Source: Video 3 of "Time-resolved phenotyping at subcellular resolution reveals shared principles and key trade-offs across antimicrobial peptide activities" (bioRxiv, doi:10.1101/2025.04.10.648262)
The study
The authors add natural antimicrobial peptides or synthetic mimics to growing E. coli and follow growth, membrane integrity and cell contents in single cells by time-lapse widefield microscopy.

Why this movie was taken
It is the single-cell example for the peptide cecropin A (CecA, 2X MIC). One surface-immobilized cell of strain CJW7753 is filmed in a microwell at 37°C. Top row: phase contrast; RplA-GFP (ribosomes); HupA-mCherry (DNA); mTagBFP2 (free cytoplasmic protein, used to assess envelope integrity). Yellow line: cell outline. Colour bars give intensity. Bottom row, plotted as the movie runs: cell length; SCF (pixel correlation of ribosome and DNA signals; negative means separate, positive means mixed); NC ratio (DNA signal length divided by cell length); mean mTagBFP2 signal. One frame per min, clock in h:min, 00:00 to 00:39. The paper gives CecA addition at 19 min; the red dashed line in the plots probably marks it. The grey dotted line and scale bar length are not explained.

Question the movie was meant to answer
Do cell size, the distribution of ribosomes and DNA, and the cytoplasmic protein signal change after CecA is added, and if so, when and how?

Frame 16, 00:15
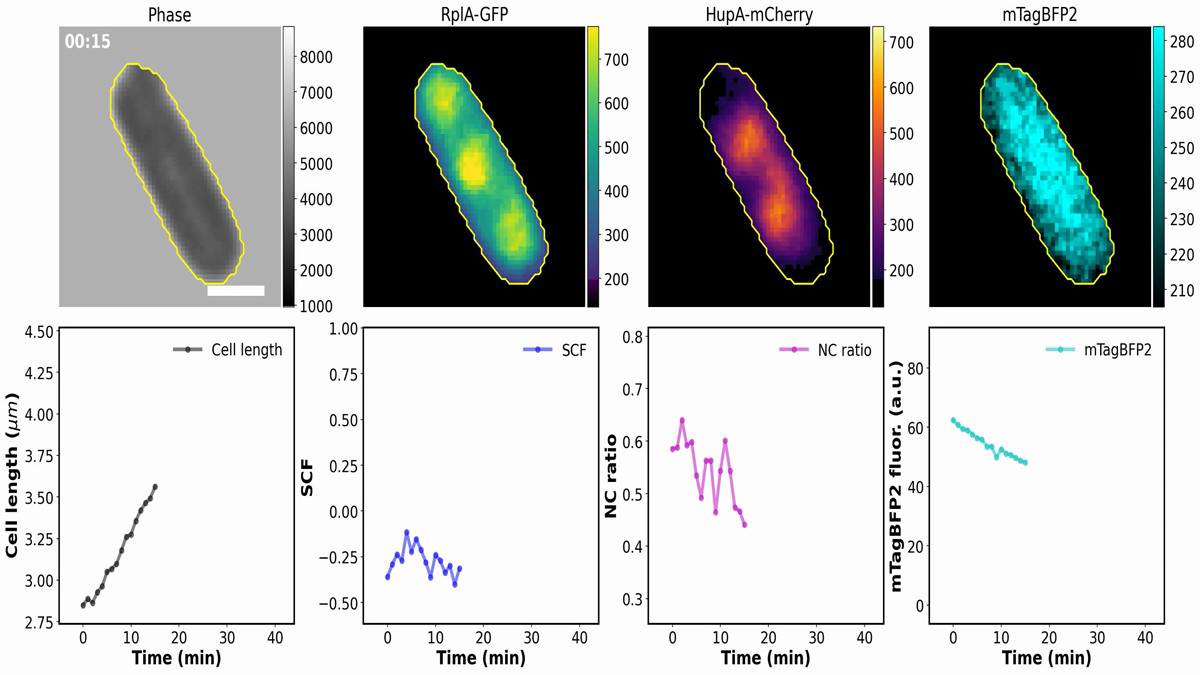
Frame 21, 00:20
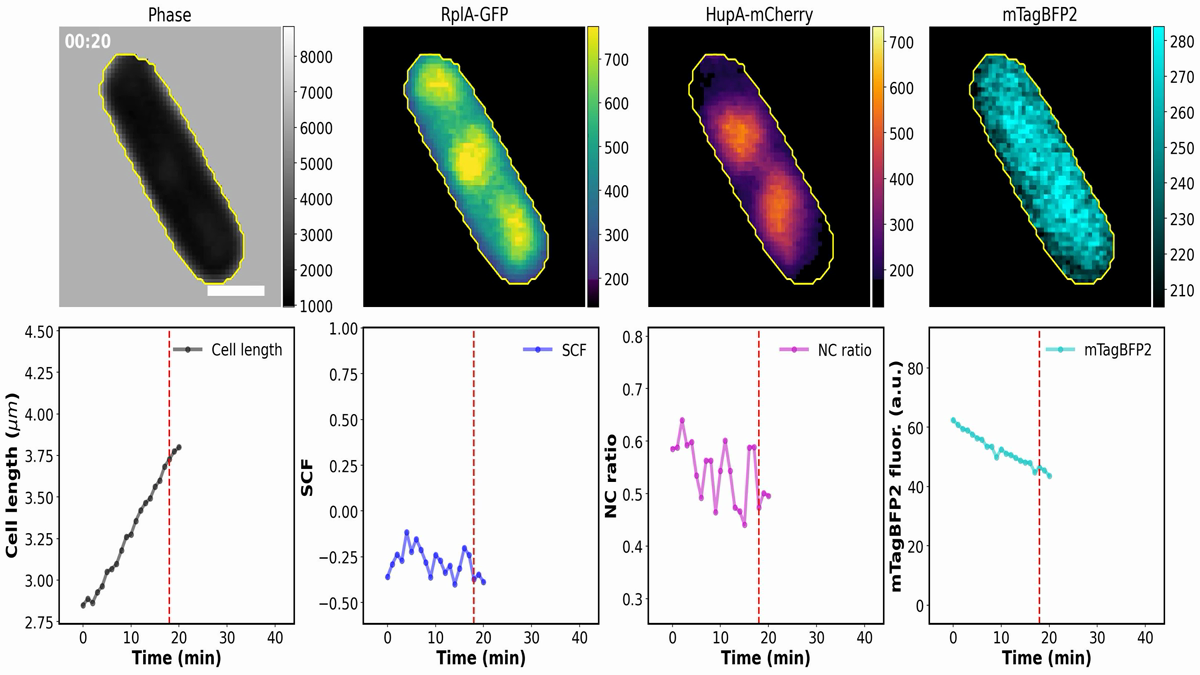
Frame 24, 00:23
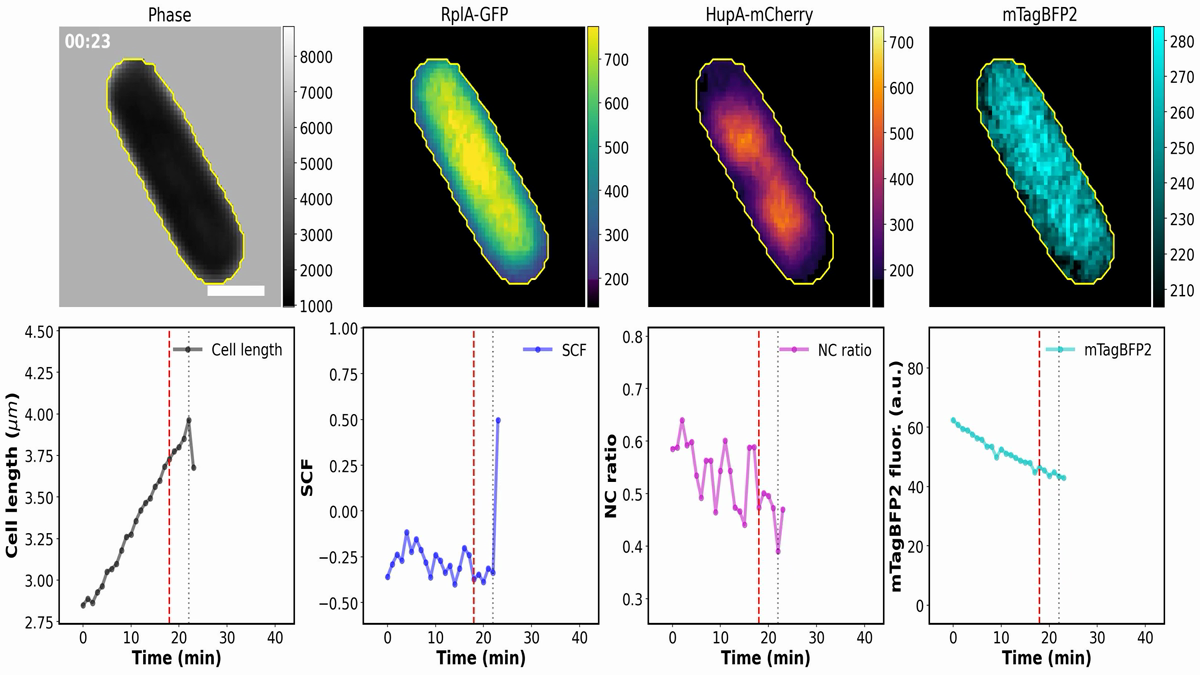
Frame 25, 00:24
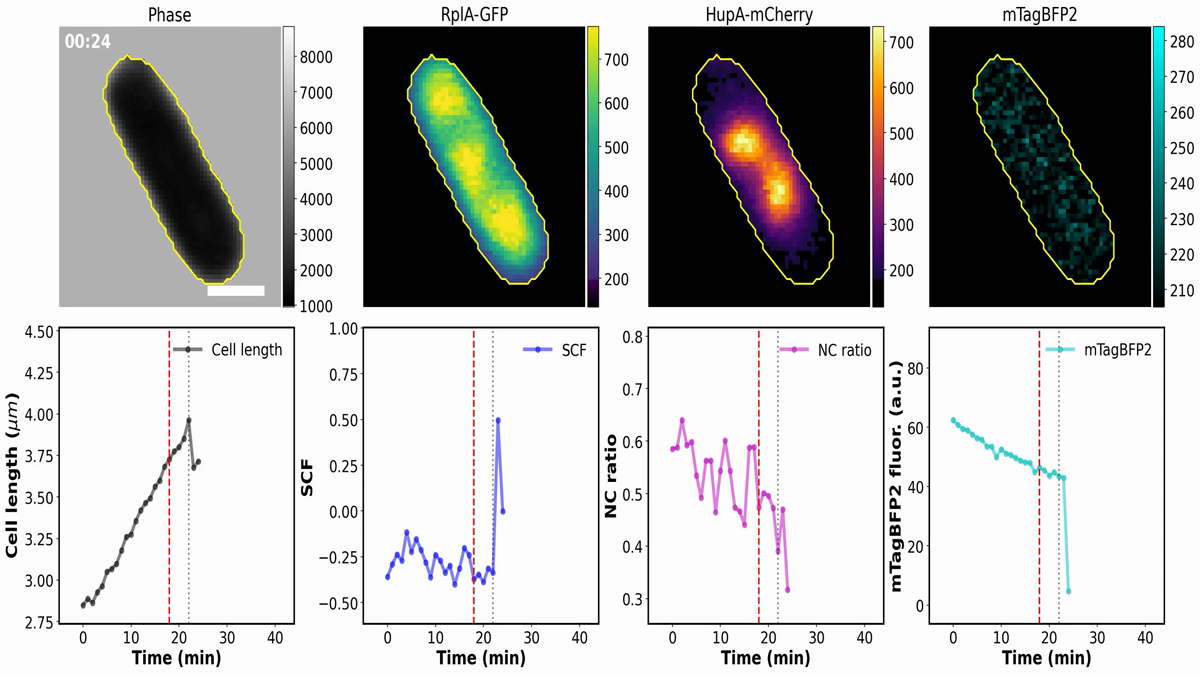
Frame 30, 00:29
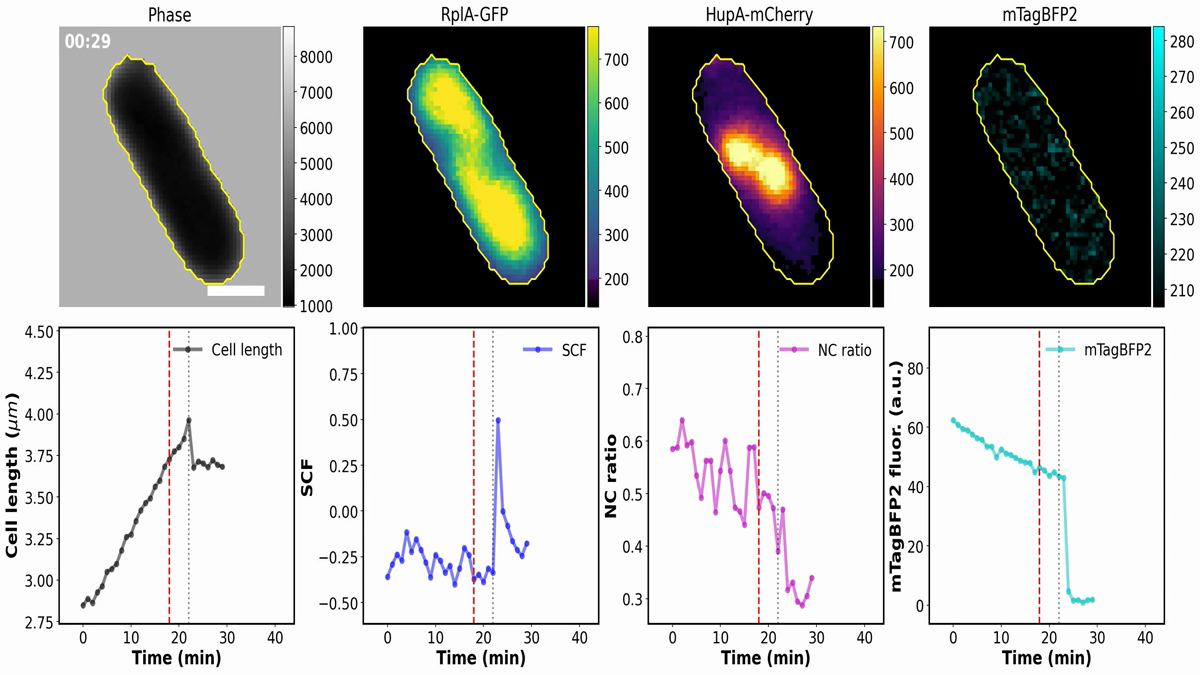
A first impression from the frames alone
Shrinkage and ribosome–DNA mixing come one minute before bulk cytoplasmic protein loss. Frames: between 00:22 and 00:23 the cell shortens from about 3.96 to 3.68 µm and SCF jumps from about -0.33 to +0.50, while mean mTagBFP2 stays near 43. mTagBFP2 drops to about 5 only at 00:24. Inference: the interior fails in two steps. First comes loss of turgor or envelope tension, perhaps with ion or ATP loss, and then openings large enough for a 27 kDa protein. Internal collapse would then not be a result of emptying the cell. Limits: one cell, one-minute sampling, and unknown channel order within each minute.

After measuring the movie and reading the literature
Cell shrinks and mixes before most protein escapes
In this one cecropin A-treated E. coli cell, the cell shortens and its ribosomes spread into the DNA region one frame (about a minute) before most of a soluble protein leaves, an order the source paper already reports, although a small share of the protein may already be missing at the moment of shrinkage.

First, what is untested: no movie here measures turgor, ions, ATP or membrane potential, and one-minute frames cannot order events within a minute. The proposed cause is inference.

The order itself is real. In the one cell with all channels (1 of 1), outline area falls 5.8% between 00:22 and 00:23 with width unchanged, while ribosome/DNA pixel correlation jumps from 0.21 to 0.72. Mean mTagBFP2 stays on its slow trend and collapses only at 00:24. Saturation and repeated frames are excluded. The mTagBFP2 image at 00:23 looks like a shortened cell, so it was probably not exposed before the shrinkage, though mainly one pole carries that test.

The other CecA movie repeats shrinkage before bulk protein loss (2 of 2 cells; mixing not testable there). At its shrink frame periplasmic protein is gone, most cytoplasmic mTagBFP2 remains, and plotted SYTOX Green first rises. Dye entry before shrinkage is therefore not shown.

One measurement goes against a clean two-step failure. Shrinkage should concentrate mTagBFP2, as it does GFP and mCherry. Instead, integrated mTagBFP2 is about 8% and 11% below trend at the shrink frame in 2 of 2 CecA cells, beyond frame-to-frame scatter. The 314-cell mean is also about 11% down at the mixing peak and less than half a minute later. Some protein may thus leave as the cell shrinks, and a single breach with escape over tens of seconds remains a serious rival (about 0.4). An uncertain exposure order would also mimic the deficit.

Other peptides show that emptying is not required in general: one Indo cell shrinks with protein retained, and one PR-39 cell and the means for Bac7, Tur1A and CamBac show mixing with protein retained. These do not test CecA.

The paper already reports the result. It says homogenization often slightly precedes mTagBFP2 loss, suggests reorganisation can precede protein leakage, and warns that subtler membrane damage is possible. Fig 3B shows this cell and Fig 3C the population mean; Figs 1, 2, S2 and S4 agree. The nearest outside papers opened describe shrinkage with outer-membrane failure and osmolyte loss under LL-37, mixing after inner-membrane permeabilization, and rapid small-molecule leakage with lactoferricins. What is left is a small quantitative caution: the protein is not fully retained when the cell shrinks.

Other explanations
(a) One breach that already passes some protein at the shrink frame, with the rest escaping over tens of seconds. For: 8% and 11% integrated deficits in 2 of 2 CecA cells, ~11% mean drop at the SCF peak. Against: shrinkage or mixing without loss, but only with other peptides. About 0.4.
(b) mTagBFP2 exposed before the shrinkage within 00:23; this would also produce an apparent deficit from cropping. Against: pole profile (mainly one pole). Fig 3C averages cannot exclude it, since all cells would share the exposure order. About 0.08.
(c) Osmotic or dilution effect of adding peptide. Against: growth continues until 00:22 after addition at 18-19 min. About 0.01.
(d) Focus, saturation or outline artefact. Against: several channels and the outline agree, saturation <0.1%. About 0.01.

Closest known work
Nearest: the source preprint (opened): same cell, order and caveat. Left over here: the integrated ~8-11% deficit at the shrink frame (2 cells) and the pole-profile check.
PMC5509375 (opened; LL-37): loss of periplasmic GFP almost always coincides with moderate shrinkage; inner-membrane dye entry follows within about 5 min with further shrinkage "presumably due to loss of osmolytes". Same: stepwise failure and osmolyte reading. Differs: peptide, no ribosome/DNA signal or cytoplasmic protein lag.
PMC6338858 (opened; LL-37): DNA-ribosome mixing increases after inner-membrane permeabilization. It also cites cecropin A work with merged DNA and ribosome distributions at long times (original not opened; not found). Differs: nucleoid expands, where here mixing is transient and the DNA compacts.
PMC9352351 (opened; lactoferricins): ions and small molecules leak within seconds, about 5% cell shrinkage. Differs: population scattering, other peptides.

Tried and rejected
Withdrawn from the first version: 'SYTOX Green rises before the shrink frame in Video 1'. The displayed image brightens at 00:27-00:28, but the plotted signal is essentially flat until 00:28 and rises at 00:29, with the shrinkage; SYTOX entry before shrinkage is not shown. Also withdrawn: the claim that the deficit may be noise (now beyond trend scatter in 2 of 2 cells), and that Fig 3C argues against an exposure-order artefact.
Exposure-order artefact: not supported but not fully excluded. Repeated frame: rejected. GFP saturation: rejected. Plot digitising failed for several points.

